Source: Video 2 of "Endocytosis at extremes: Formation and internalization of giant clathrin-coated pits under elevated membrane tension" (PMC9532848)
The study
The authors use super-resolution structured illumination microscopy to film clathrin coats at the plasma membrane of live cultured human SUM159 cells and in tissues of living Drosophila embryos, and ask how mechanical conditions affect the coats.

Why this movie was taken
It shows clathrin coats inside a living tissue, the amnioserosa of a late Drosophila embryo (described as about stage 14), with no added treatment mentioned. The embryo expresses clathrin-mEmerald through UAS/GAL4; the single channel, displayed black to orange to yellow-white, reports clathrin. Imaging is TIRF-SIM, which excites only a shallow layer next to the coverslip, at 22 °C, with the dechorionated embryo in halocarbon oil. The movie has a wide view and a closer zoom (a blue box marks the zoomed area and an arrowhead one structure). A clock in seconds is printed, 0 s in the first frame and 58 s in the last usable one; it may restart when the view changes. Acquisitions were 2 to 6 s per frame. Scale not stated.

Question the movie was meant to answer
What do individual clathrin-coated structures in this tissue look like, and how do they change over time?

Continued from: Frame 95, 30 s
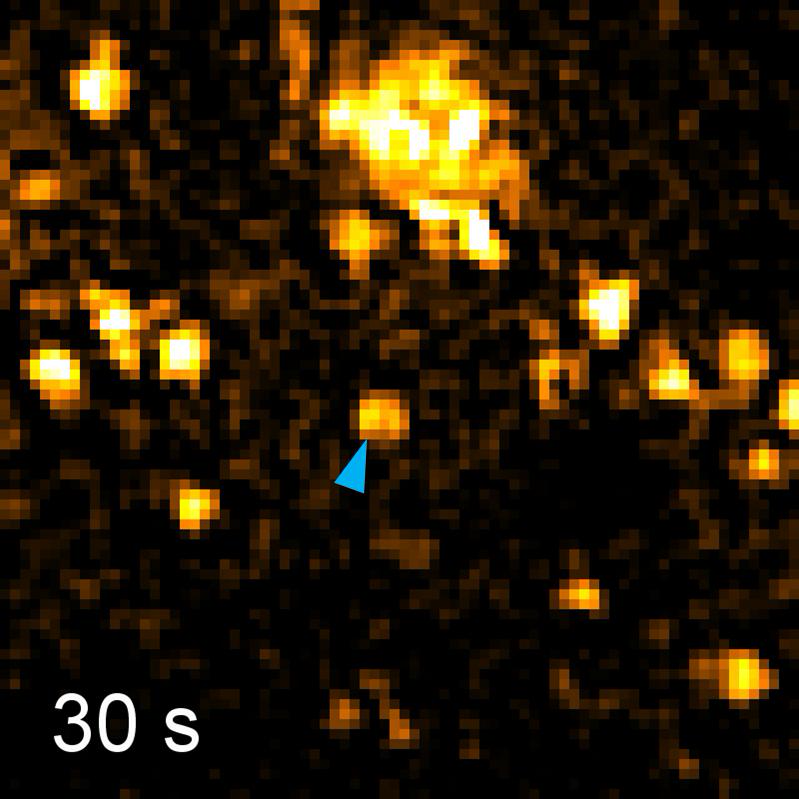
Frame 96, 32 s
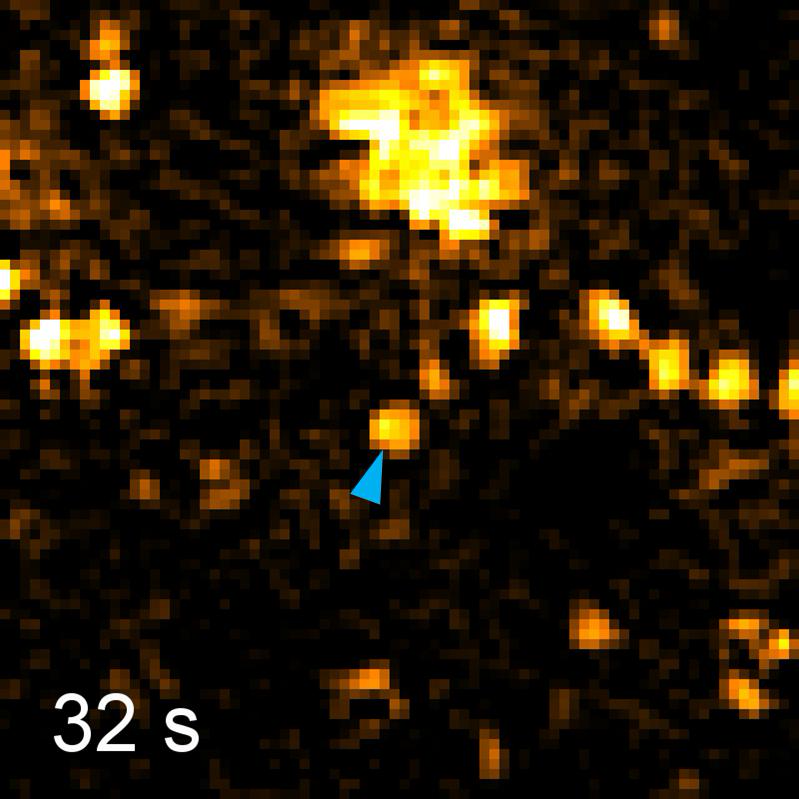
The arrowhead coat holds its clathrin: at 32 s its peak recovers a little, while its total and footprint are at most slightly larger than at 30 s. Swings this small say little about curvature; what holds is that the coat has remained a single, recognisable spot, brightest at its centre, through about 20 s of net gain, as an assembling pit should. It again shifts slightly away from the large body.

Elsewhere the tissue rearranges abruptly. A bright compact structure and a weaker one appear between the coat and the body within 2 s, while the weak broken ring vanishes and the body's elongated lower lobe shortens. The lobe may have shed a clathrin-bearing carrier, but no connection or transit is visible, so entry into the excited layer is equally possible. The former corner spot flattens, dims and lies farther from the body, through uncoating or departure.

On the arrowhead's side, the nearby cluster is replaced by a bridged pair, with identities lost between frames, and a bright spot below it fades to weak fragments. Mobile endosomal elements explain this pace better than ordinary pit assembly.

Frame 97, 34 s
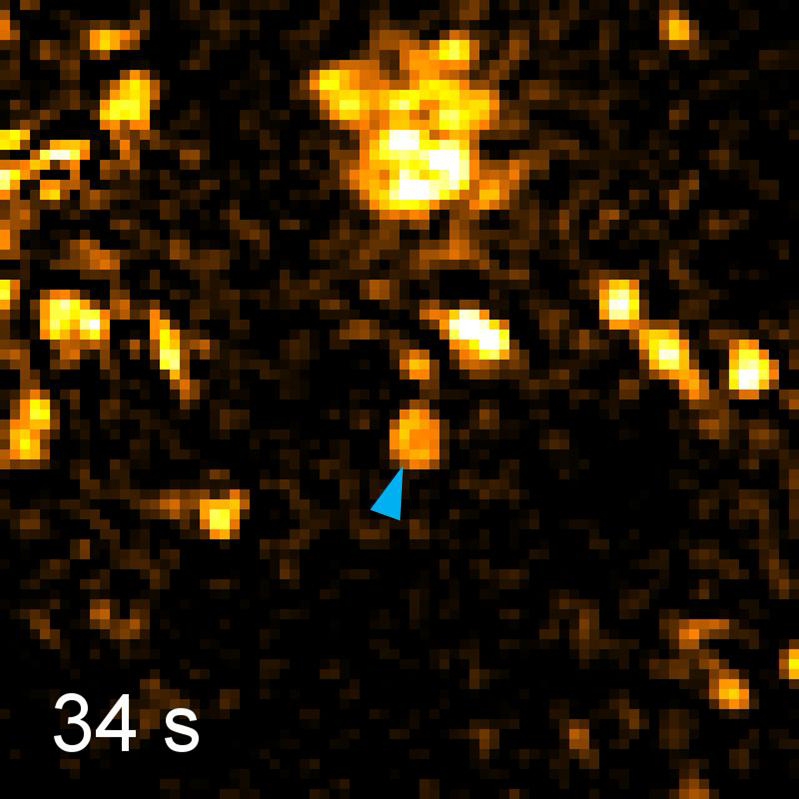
The arrowhead coat takes up more clathrin, by roughly a sixth, and spreads it over a larger footprint: its patch is broader and longer at 34 s, its peak is lower, and for the first time its centre is no brighter than its rim. A coat curving into a dome, seen from above, can lose its central peak this way as its projected edge stands out, but a flat lattice wider than the optical resolution would also lose its peak, so a lasting dim centre is needed to support curvature.

The coat and its bright neighbour move toward each other, which tissue drift alone cannot produce; local membrane flow or a mobile neighbour would.

The large body loses its lower lobe, and clathrin concentrates around a dim gap in its lower half. With no new carrier beside it, retraction or remodelling fits better than shedding. On the arrowhead's side, the bridged pair draws into one lump and a thin streak appears within 2 s, again favouring mobile or tubular endosomes, although motion during exposure could sharpen such streaks. A nearby weak structure becomes compact and brighter, compatible with coat assembly or entry into the excited layer.

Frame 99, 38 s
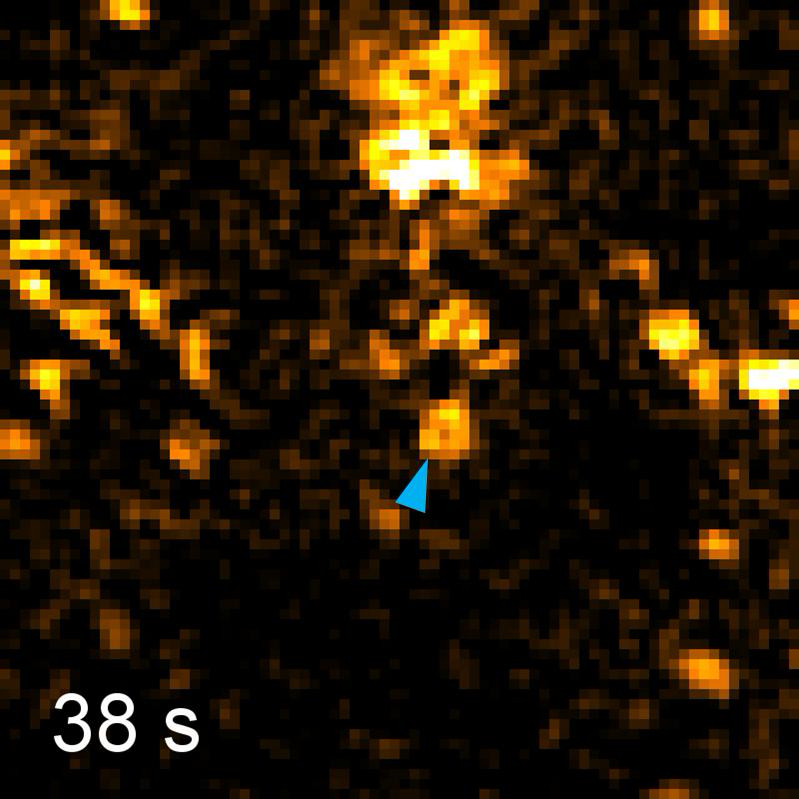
The arrowhead coat survives a brief dip. Its patch is smaller and dimmer at 36 s, then by 38 s regains a footprint at least like that at 34 s, with a brighter upper edge and a weaker interior. The centre has now failed to outshine the rim since 34 s, which is compatible with a curved coat seen from above, but the outline is uneven and not yet a clear ring. The coat shifts sideways much as some distant structures do, so tissue drift probably explains most of its movement.

Its bright neighbour behaves differently: clathrin bends into a hook reaching toward the coat at 36 s, then becomes dimmer, separate pieces by 38 s. A tubulating or dividing endosome, or clustered mobile vesicles, fits better than one pit.

On the arrowhead's side, a compact lump gives way to a chain and then a long slanting strand. The strand lies beside other strands running parallel to it, as SIM reconstruction can draw when structures move during the exposure, so it is weak evidence for a tubule. A compact structure above fades over two steps through uncoating or departure. The large body loses its upper side lobe and concentrates clathrin along its lower edge, with no traceable release.

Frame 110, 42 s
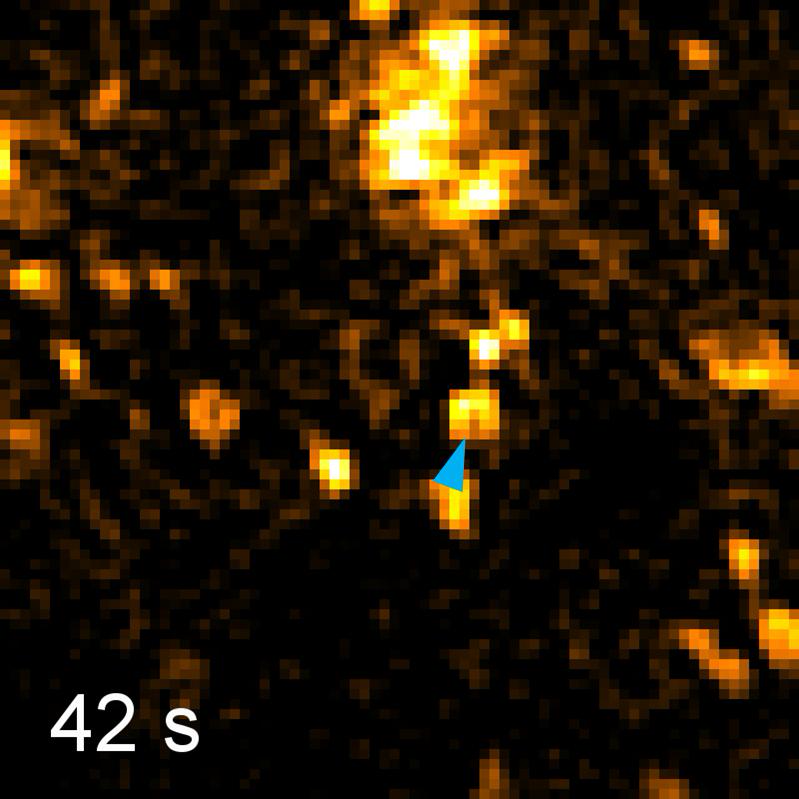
The arrowhead coat resolves as a small ring. At 40 s its clathrin surrounds a dim centre on all sides, the centre lying well below the rim, and total clathrin stays near its 38 s level. After the flat-topped and weakly hollow profiles since 34 s, this is the best evidence so far for a curved coat seen from above, whose sides project more clathrin than its top. A flat lattice thinning in the middle or a small clathrin-ringed vesicle could look similar, and the gap is barely above the resolution. By 42 s the coat is brighter along the edge facing the large body, with only slightly more total clathrin and a notch opposite, so the closed ring lasts one image.

On the arrowhead's side, a dim irregular patch becomes a compact spot by 40 s and a small ring by 42 s, another candidate curved coat or a small endosome.

Two bright structures also appear by 42 s, one elongated beside the coat and one compact farther off. Arrival from deeper or sideways explains that better than assembly from nothing. The strands on that side are now separate spots, more likely vesicles or pits imaged without motion than a divided tubule. The large body's clathrin shifts from its lower edge into several bright domains, without a traceable release.

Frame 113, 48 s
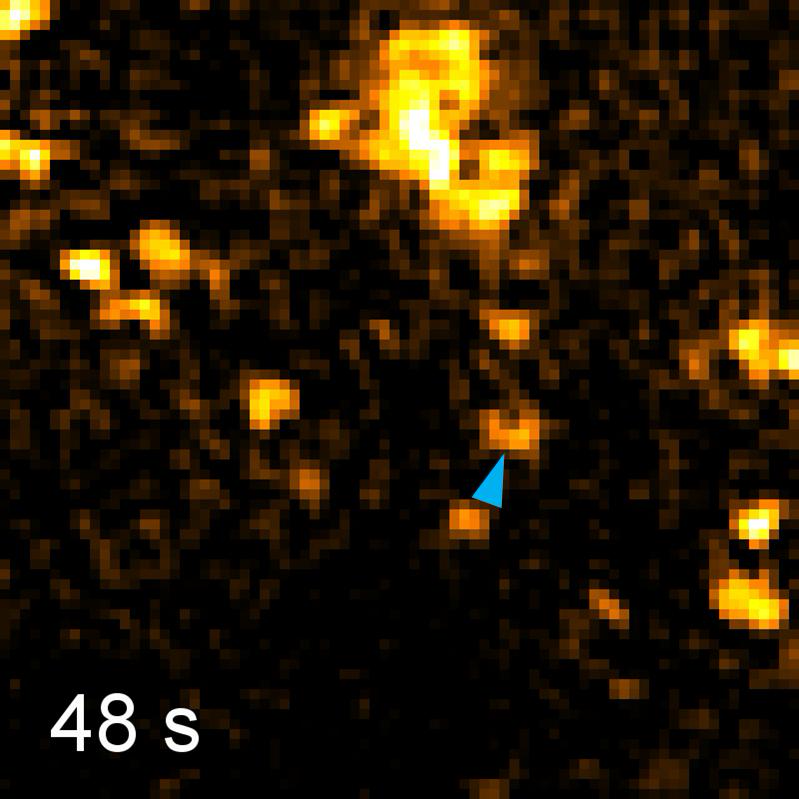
The arrowhead coat passes its peak and starts losing clathrin: it is filled in and holds the most clathrin at 44 s, about a fifth less at 46 s and about a third less at 48 s, when it is an uneven arc. Some 30 s of net assembly with no sustained narrowing, then loss, fits a pit that buds and begins to be uncoated by Hsc70 and auxilin, but sinking out of the excited layer would look similar. The notch now faces the large body instead of away from it, so such arcs alone say little about curvature; the closed ring at 40 s says more.

The small ring on the arrowhead's side is a second coat candidate. It gains clathrin from 42 to 46 s, briefly fills in at 44 s and shows a dim centre within a wider ring at 46 s. By 48 s it is narrower and notched with a similar peak. The bright spot between it and the arrowhead coat nearly vanishes between 46 and 48 s, through rapid uncoating or departure.

Near the patch edge, three spots link at 44 s and separate by 48 s, favouring mobile or tubular endosomes. The large body's clathrin rearranges into loops around gaps.

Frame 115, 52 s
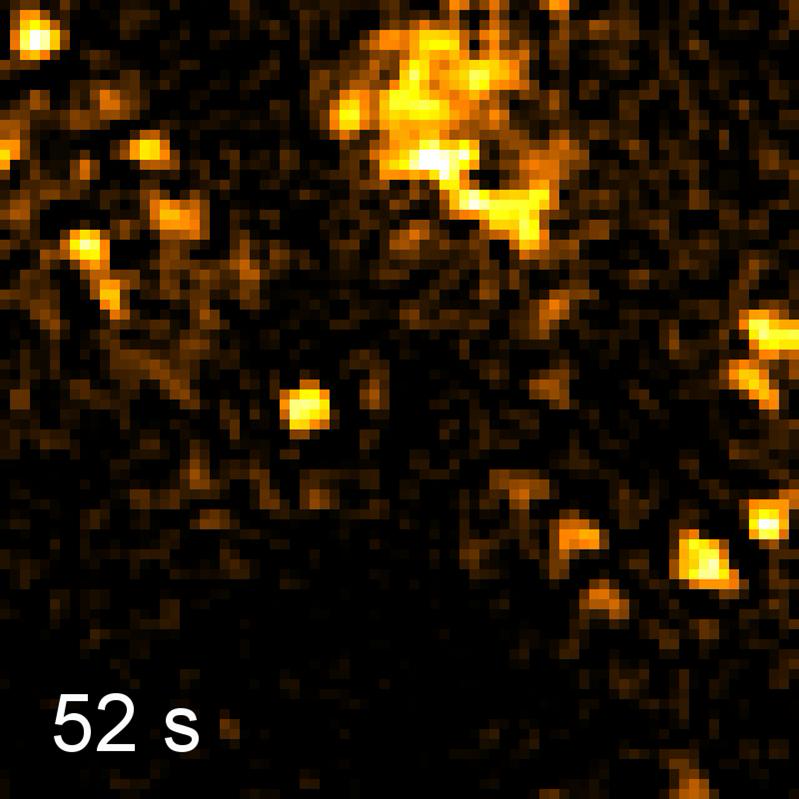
The coat at the arrowhead completes its clathrin loss abruptly: the arc that still held about two thirds of the peak signal at 48 s is barely above background at 50 s and no longer recognisable at 52 s. From its first hint near 12 s it has lasted about 38 s, with roughly 30 s of uneven assembly and 6 s of loss. In cultured cells, pits last about a minute and uncoating takes 6 to 10 s [PMC2731173], so this course is plausible for a pit that buds and is uncoated. The spot between the coat and the large body also fades, so local retreat from the excited layer remains possible, and scission itself is not visible. A brighter patch just beyond the coat's last position at 52 s may be a new structure or, less likely, the same one displaced.

The small ring on the arrowhead's side takes the opposite course: after a short shift, probably the same structure is a filled, compact spot at 50 s with a much higher peak, which persists at 52 s. A coat closing around its bud could fill in this way, though a second structure overlapping it could too. Its brightening rules out general dimming.

At the patch edge beyond the coat, the larger of two bright neighbours becomes compact and moves inward by 52 s while the other barely moves, favouring a mobile endosome over tissue drift. The large body loses its looped upper pattern and stretches a lower arm, still attached.

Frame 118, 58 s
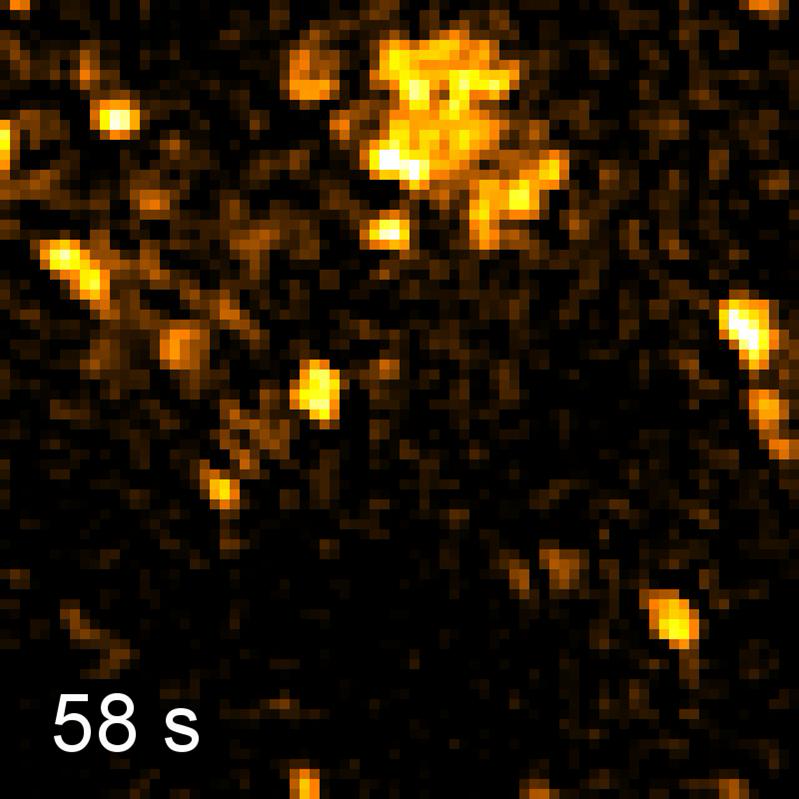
The arrowhead coat does not return: clathrin near its last position stays in weak, shifting fragments through 58 s, and the brighter patch seen beyond it at 52 s fades into them instead of growing. This supports its loss as an end point, by uncoating or departure. The former small ring stays a compact, bright, filled spot through 58 s, so clathrin structures here differ in lifetime, and neither general dimming nor complete defocus explains the loss.

The large body gives its clearest separation yet. A bump touching its lower edge at 54 s is joined to it by a thin link at 56 s, then stands apart as a bright spot at 58 s. A clathrin-bearing carrier pinching off would look like this, but the spot hardly moves away, so a neighbouring pit or lost link remains possible.

Two spots on the former ring's side merge into one streak, probably tubular or closely packed endosomes. Below them, a faint structure becomes a compact spot by 58 s, perhaps a new coat assembling.

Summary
Amnioserosa cells maintain many clathrin structures at their surface while continually replacing them. Adaptors normally recruit triskelia into a lattice, the membrane buds, and Hsc70 and auxilin strip the coat. In the wide view (0 to 118 s), hundreds of small clathrin-mEmerald puncta appear, disappear and regroup around larger bodies, probably endosomal or Golgi-associated clathrin or pit clusters, many of which persist. Total signal falls smoothly by about a third, probably through bleaching, and some bodies lose more than that.

The zoom replays the first minute of the same recording, and one coat can be followed in it. Its clathrin is barely detectable at 12 s, grows steadily to 24 s, pauses until about 32 s, spreads and loses its central peak at 34 s, and forms a small closed ring at 40 s. It holds most clathrin at 44 s, about two thirds of that at 48 s, and is almost gone by 50 s. Assembly, budding and uncoating would fit, although vesicle movement through the shallow excited layer remains possible. A second structure goes from a dim patch through a ring (42 and 46 s) to a bright filled spot that persists to 58 s. Nearby clathrin rearranges within 2 s, too fast for ordinary pit growth, while the large body remodels and a bump on its lower edge separates by 58 s.

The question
The movie answers this for one coat better than for the tissue. Most individual structures are compact spots a few pixels across; some are rings, arcs, pairs or streaks. The arrowhead structure gives the clearest time course: about 30 s of uneven clathrin gain and about 6 s of loss, the loss matching the 6 to 10 s uncoating phase of cultured cells [PMC2731173]. Its footprint grows with its clathrin to about 34 to 38 s and then stays broad to 44 s. Its centre outshines its rim until 32 s but not clearly from 34 to 46 s, and at 40 s is a dim hole, as expected for a curved coat seen from above. The closed ring lasts one image and the hole is barely resolved, so the movie does not establish when curvature begins. It does not show scission and cannot distinguish uncoating from departure. One tracked structure cannot represent the tissue.

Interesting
The arrowhead coat's footprint never shrinks steadily while it gains clathrin, and it becomes ring-like before it is complete. It may curve as it grows. A large flat lattice bending late should instead shrink in projection, as reported for cultured cells, where coats reach about half their area flat before bending [PMC9929656]. Confidence is low to moderate, given few pixels and tissue motion. Measuring radial profiles of many tracked coats, with three-dimensional imaging, would test this.

Rings differ in fate. The second zoom ring fills in and brightens, whereas a ring about twice as wide in the middle of the tissue (30 to 46 s) fades without closing. The first may be a closing pit and the second a large coat dissolving or an endosome leaving; confidence is low. AP2 and endosomal markers would separate them. Chains and strands that form and break within 2 s may be tubular endosomes, but parallel strands at 38 s suggest motion during SIM exposure, so confidence is low.

The large body repeatedly extends lobes, and between 54 and 58 s a bump separates through a thin link. It may be a sorting compartment releasing carriers. Confidence is moderate for remodelling but low for release. Cargo and membrane markers, faster volume imaging and acute dynamin inhibition (for example, temperature-sensitive shibire) could test this.

